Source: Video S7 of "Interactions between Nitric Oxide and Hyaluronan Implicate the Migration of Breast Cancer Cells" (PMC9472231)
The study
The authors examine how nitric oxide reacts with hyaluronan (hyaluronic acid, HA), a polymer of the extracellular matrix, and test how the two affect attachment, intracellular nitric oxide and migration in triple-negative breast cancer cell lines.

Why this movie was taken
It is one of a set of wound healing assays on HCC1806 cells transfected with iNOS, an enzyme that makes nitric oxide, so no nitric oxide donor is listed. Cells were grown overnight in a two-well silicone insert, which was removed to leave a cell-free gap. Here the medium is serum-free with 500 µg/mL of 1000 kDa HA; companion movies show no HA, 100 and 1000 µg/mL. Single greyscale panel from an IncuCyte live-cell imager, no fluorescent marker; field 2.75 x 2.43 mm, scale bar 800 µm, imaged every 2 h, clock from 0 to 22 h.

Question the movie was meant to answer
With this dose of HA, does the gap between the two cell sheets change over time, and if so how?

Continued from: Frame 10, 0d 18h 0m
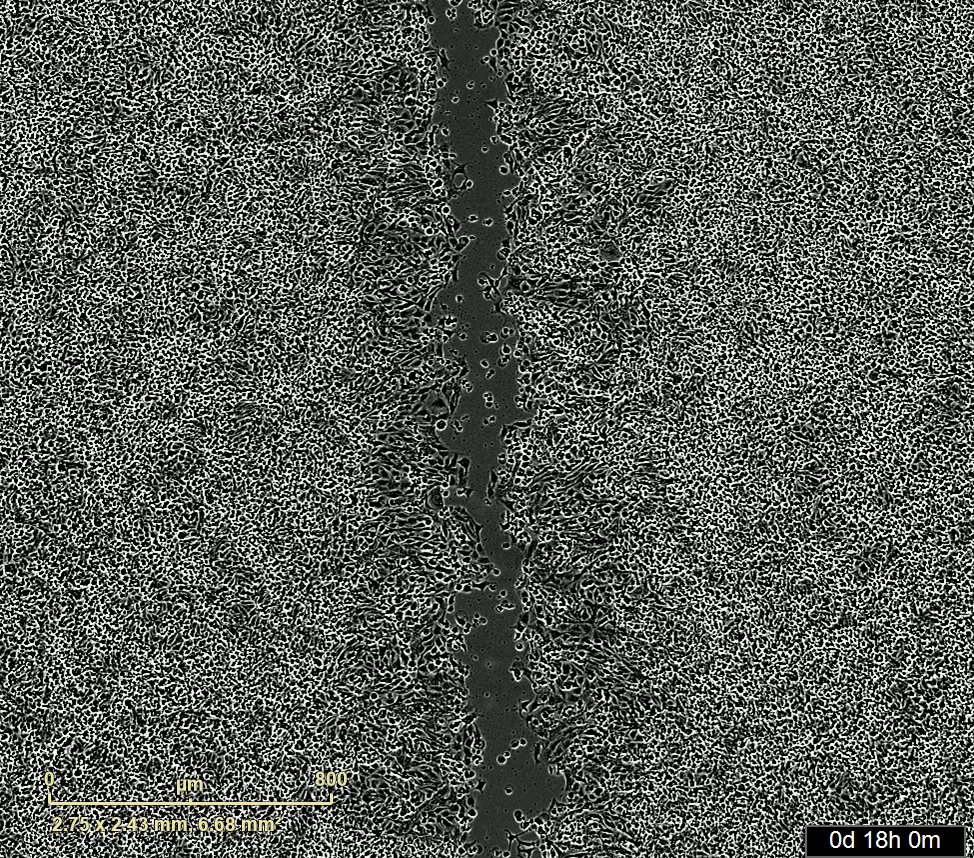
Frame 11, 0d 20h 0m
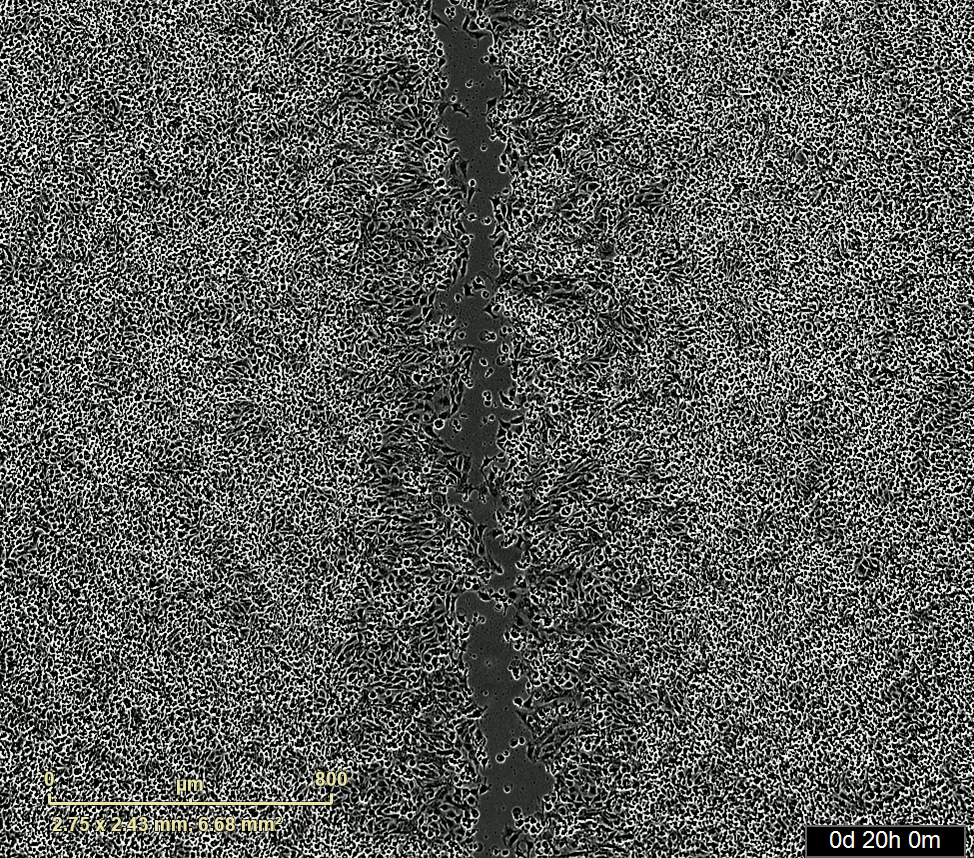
The opposing sheets now appear to be making their first contacts. At the narrow stretch where the gap was roughly 60-80 µm, tapered cells from both margins reach one another across a thin bridge, and farther down a line of elongated and round cells crosses the constriction, so the single strip is breaking into pockets. In other epithelial sheets, contact can suppress protrusion and allow new junctions to form; here, neither stable junctions nor arrested movement can be judged yet.

Elsewhere, migration continues at an uneven pace: most stretches gained about 10-30 µm per side, leaving pockets roughly 80-140 µm wide and a lowest recess near 190 µm. One recess beside a stationary round cell barely advanced, even though its neighbours lead on both sides. Behind the margins, cells remain loose and elongated, many pointing toward the gap, consistent with continued traction and spreading. With 500 µg/mL HA, closure is well advanced but incomplete.

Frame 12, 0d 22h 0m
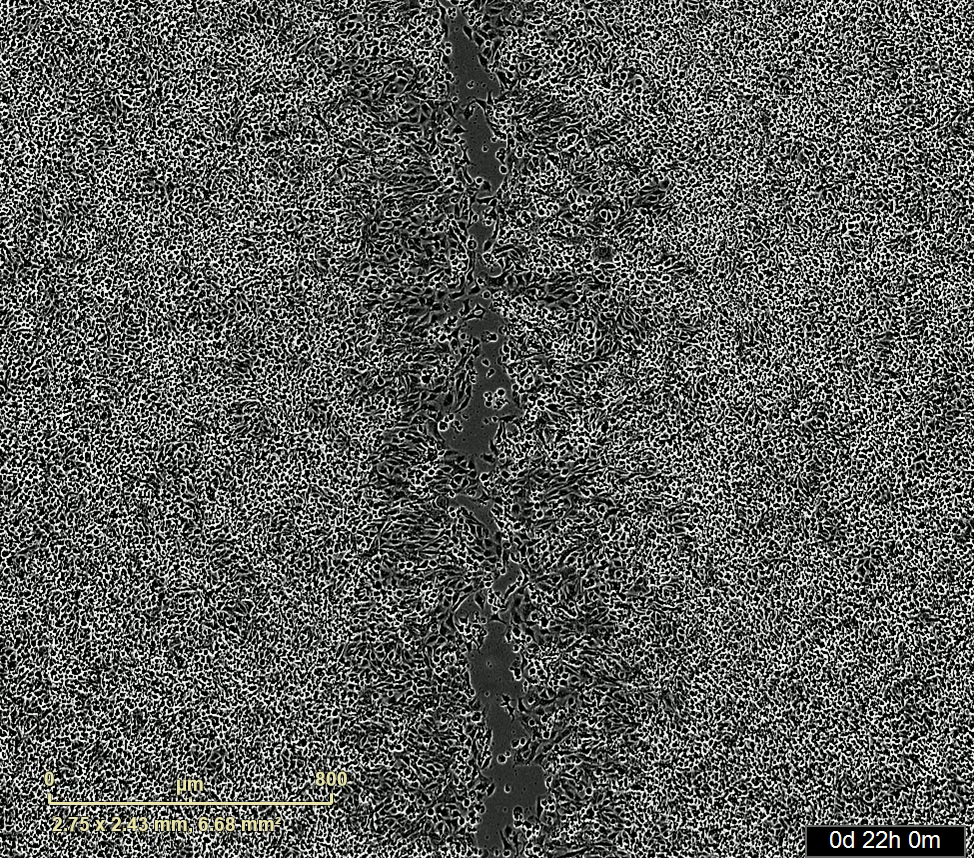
The two sheets are now joining at several places, so closure has shifted from two advancing fronts to a row of shrinking pockets. The contacts seen at 20 h have thickened into bands several cells deep. Cells from both margins also meet, or nearly meet, at new crossings above them, where tapered cells bridge what was a gap of roughly 60-90 µm. That these bridges widen rather than retract suggests the cells adhere to one another, though junctions are unlabelled.

Open pockets are now mostly about 50-105 µm wide, with a few stretches near 150 µm and about 170 µm in the lowest recess. The recess beside the stationary round cell has again advanced little, and some cells bordering that pocket now lie along the edge, perhaps drawn toward neighbouring bridges. Across that pocket, dark, spread edge cells that faced a stranded trio of round cells are gone; a round cell and a granular clump now sit beside the trio, making a cluster of about six, and the margin behind lies roughly 30 µm further back. Those edge cells probably rounded up and lost their hold on the sheet, so joining is not uniform; rounding for division is also possible.

With 500 µg/mL HA, then, the gap narrowed steadily, averaging about 10 µm/h per side, without fully closing by 22 h. Whether HA slowed this needs the HA-free companion.

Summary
HCC1806 sheets closed most of the gap by collective migration in serum-free medium with HA. At 0 h, densely packed sheets faced a strip about 500 µm wide. After a slower, uneven first 2 h (about 7 µm/h per side), the insert-moulded margins became lobed and tapered or star-shaped edge cells appeared. The gap narrowed to about 370-420 µm at 6 h, 240-290 µm at 12 h and 155-200 µm at 16 h. Cells behind the margins progressively loosened, enlarged and elongated, many toward the gap. This suggests that edge cells gripped the substrate and pulled followers through junctions as crowding eased, though actin, adhesions and junctions were unlabelled. Local groups led, stalled and were overtaken, and the margin that lagged at first became the slightly faster one from about 8 h, but the overall pace stayed near 9-12 µm/h per side after the first 2 h. Opposing cells first appeared to touch at 20 h, and by 22 h bridges had divided the strip into pockets. Most stranded cells stayed round, so the sheets, not these cells, did most of the closing.

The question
Yes: with 500 µg/mL HA, the gap between iNOS-transfected sheets narrowed steadily, and about 90% of its area was covered by 22 h. The 0, 6, 12 and 16 h frames show both margins advancing; the 22 h frame shows bridges separating open pockets, mostly about 50-105 µm wide and about 170 µm in the lowest recess. The movie answers this clearly for one field. Over the first 8 h its sheets moved at about 7-11 µm/h per side. The companion fields, with treatments taken from file order, moved at about 4-9 (no HA), 7-10 (100 µg/mL) and 11-12 µm/h (1000 µg/mL), so this field gives no sign that HA slowed the sheets. That is only one field per dose, with gaps starting between about 290 and 500 µm, so it cannot establish a dose effect without replicates. The movie also does not show the role of nitric oxide, and it cannot fully separate migration and spreading from division, although no burst of division was evident.

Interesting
1. The loosened, elongated zone extends several hundred micrometres behind the margins in places by 22 h; within about 200 µm of the gap, cell bodies are roughly 15% sparser than beyond 500 µm, a difference absent at 0 h. It could mark tension and decompression spreading rearward through junctions. I am confident of the shape change, less so of its cause. Cell tracking, traction force microscopy and E-cadherin disruption would test it.

2. Most stranded cells stay round beside migrating sheets. They may be dying, or may need neighbours to spread, with HA adding a further barrier to weak adhesion. Between 20 and 22 h, spread edge cells next to one stranded trio also seem to round up and join it, so some round cells can come from the sheets. The rounding is clear; the cause is uncertain. A viability dye, plus sparse plating with and without HA and with CD44 blocking, would separate these possibilities.

3. One notch beside a stationary round cell advanced only about 15-25 µm in its deepest part from 16 to 22 h, against nearly 60 µm for the average margin. Edge tension, poor local adhesion or cells being drawn sideways toward bridges could hold it back. The lag is fairly certain, the mechanism speculative. Live actin and myosin imaging, laser cutting of the edge and more frequent imaging could distinguish these.

